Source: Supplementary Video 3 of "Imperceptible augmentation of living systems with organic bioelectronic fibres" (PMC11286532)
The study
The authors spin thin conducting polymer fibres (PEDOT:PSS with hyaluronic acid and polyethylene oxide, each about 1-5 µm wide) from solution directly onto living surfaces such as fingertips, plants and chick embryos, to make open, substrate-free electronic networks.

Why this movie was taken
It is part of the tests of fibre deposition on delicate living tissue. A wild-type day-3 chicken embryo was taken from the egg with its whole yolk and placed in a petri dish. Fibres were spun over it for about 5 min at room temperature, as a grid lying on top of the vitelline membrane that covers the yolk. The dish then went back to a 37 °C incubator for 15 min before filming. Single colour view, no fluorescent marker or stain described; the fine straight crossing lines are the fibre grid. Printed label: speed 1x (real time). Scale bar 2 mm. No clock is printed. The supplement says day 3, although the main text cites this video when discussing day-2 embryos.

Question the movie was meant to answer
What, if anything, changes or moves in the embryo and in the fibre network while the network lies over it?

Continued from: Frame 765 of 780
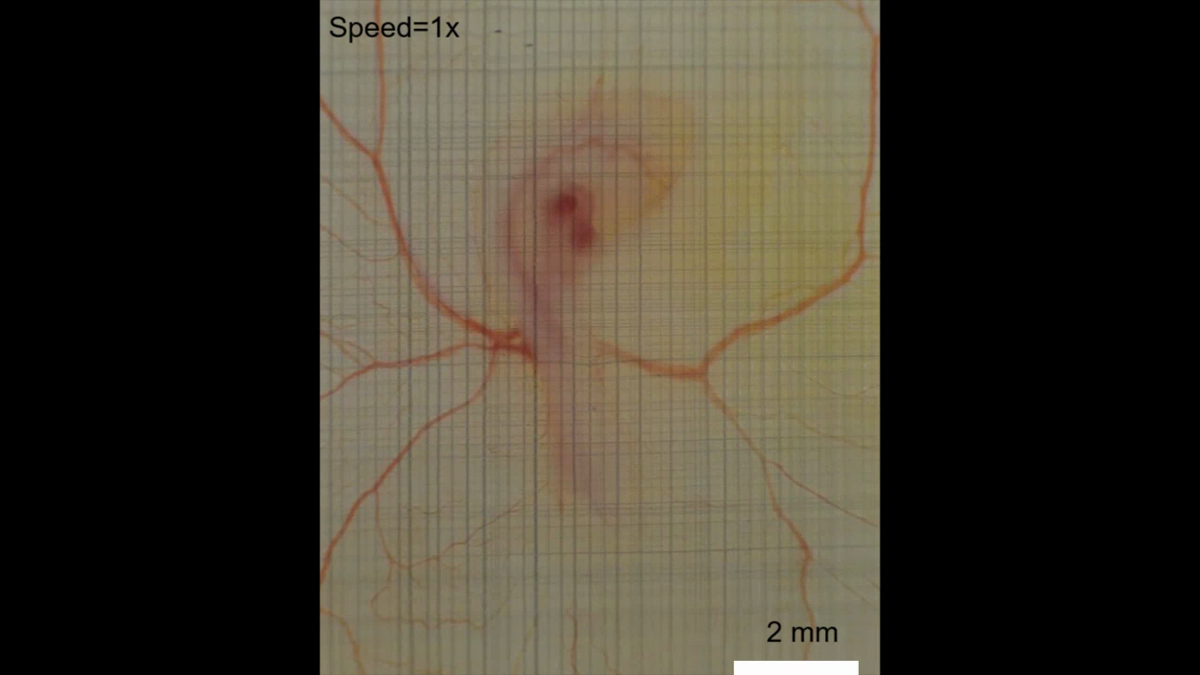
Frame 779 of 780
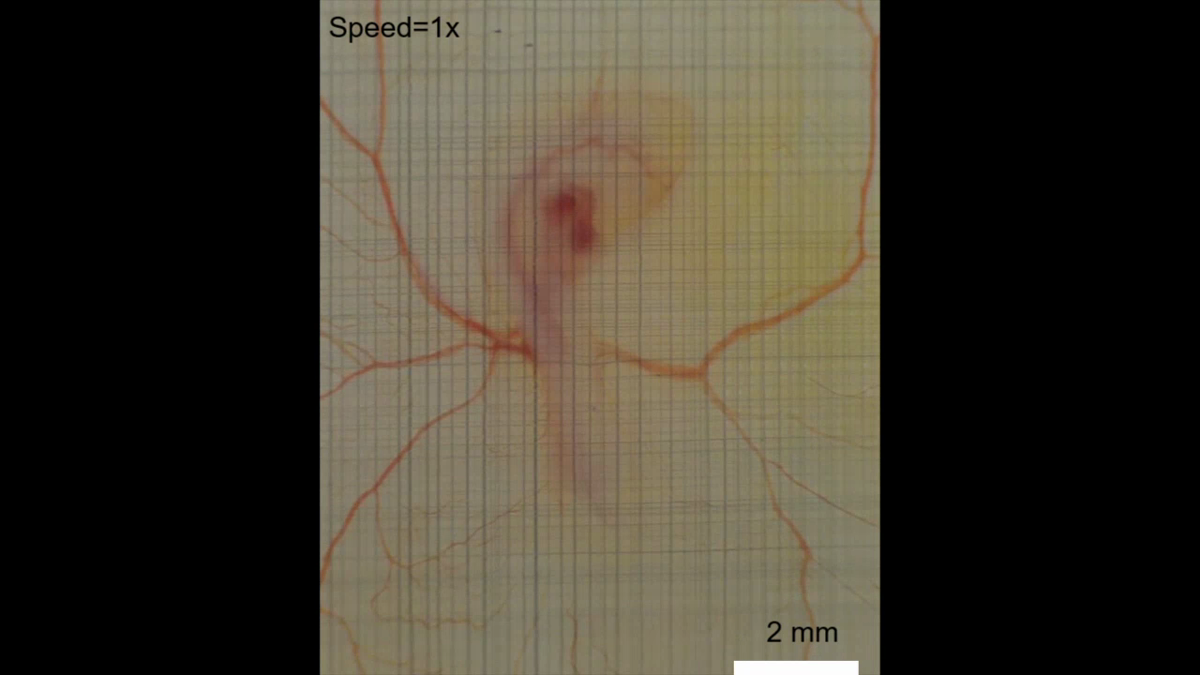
The heart completes its sixth beat by refilling, so the recording ends with it relaxed and its chambers charged with blood. The lower lobe, provisionally ventricle, is already a distinct spot at frame 765, then becomes denser and broader by about 772-777. The limb joining it to the upper lobe fills too, while the upper core becomes less compact, again consistent with blood passing downstream. This refill keeps the pace of the earlier ones, so neither ejection nor relaxation visibly falters across the six beats.

The looped vessel beside the trunk pales and its loop becomes less distinct as the ventricle fills, and the small head vessel fades. The opposite vitelline vessel holds its calibre, so the loop's change stays local, probably a vein draining into the relaxed heart.

The grid remains straight and in register. The embryo therefore keeps a slow, regular heartbeat beneath the fibres, but without an uncovered control or longer filming, the cause of the slowness and any later effect remain open.

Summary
The embryo's looped heart drives blood through vessels that branch over the yolk, and haemoglobin makes its filling visible. Over the movie the heart beats six times beneath the fibres. Ventricular emptying begins near frames 130, 255, 376, 498, 618 and 740, about 122 frames apart. That is roughly 12-15 beats per minute at 25-30 frames per second; a companion real-time film from the same study, with its own time axis, runs at about 30, which would make it 15. A warm embryo at about this age beats some 2.5 times a second (PMC3402486). Each beat runs in order. The upper lobe, probably atrium, pales slightly about five frames before the lower lobe, probably ventricle, loses most of its blood over 10-15 frames, and the upper lobe refills meanwhile. The limb joining them, probably outflow tract, pales last. The ventricle refills over the next 15-25 frames, then rests full (frames 211, 325, 779). A looped vessel beside the trunk darkens with the upper lobe's paling, stays dark through ejection, then fades as the heart refills. The large vitelline vessels stay filled and keep their calibre. Regular timing and brisk refilling suggest slow pacemaker firing, probably from cooling, rather than failing muscle.

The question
The heart's blood content changes rhythmically: its lower lobe is full at frames 211 and 325, pale at 503 during ejection, and full again at 779. The looped vessel beside the trunk and a small head vessel become more distinct with the beats, but I see no definite trunk twitch. The fibre grid stays straight and in register over the beating heart; any sideways shift in time with the beat is less than about 2 µm. The movie answers clearly that the heart keeps beating and the grid visibly holds still. It answers only partly whether the fibres are harmless, since there is no uncovered control, temperature record or later follow-up.

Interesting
First, the heart is very slow yet nearly regular. Every ventricular emptying follows an upper-lobe paling, and no such paling occurs alone, so blocked atrial beats are unlikely. Cooling of the pacemaker cells is my best guess, but handling or the fibres could contribute. I am confident of the slowness and unsure of its cause. Filming covered and uncovered embryos while logging temperature, then rewarming them, would separate these.

Second, the looped vessel beside the trunk starts to darken about three frames before the ventricle empties and fades slowly, while the opposite vitelline vessel barely changes. Starting with the atrium, it is probably a vein filled by back-pressure rather than an artery carrying the ejected pulse; local lifting is not excluded. Its link to the beat is sure, its cause moderately so. High-speed red-cell tracking or Doppler with depth imaging would show flow direction and movement.

Third, the limb joining the two lobes pales only as the ventricle starts to refill. Outflow tract contracting last, in a peristaltic-like wave, would explain this, but overlap in the looped heart could mislead. My confidence is moderate; optical coherence tomography or calcium imaging would reveal the contraction sequence.

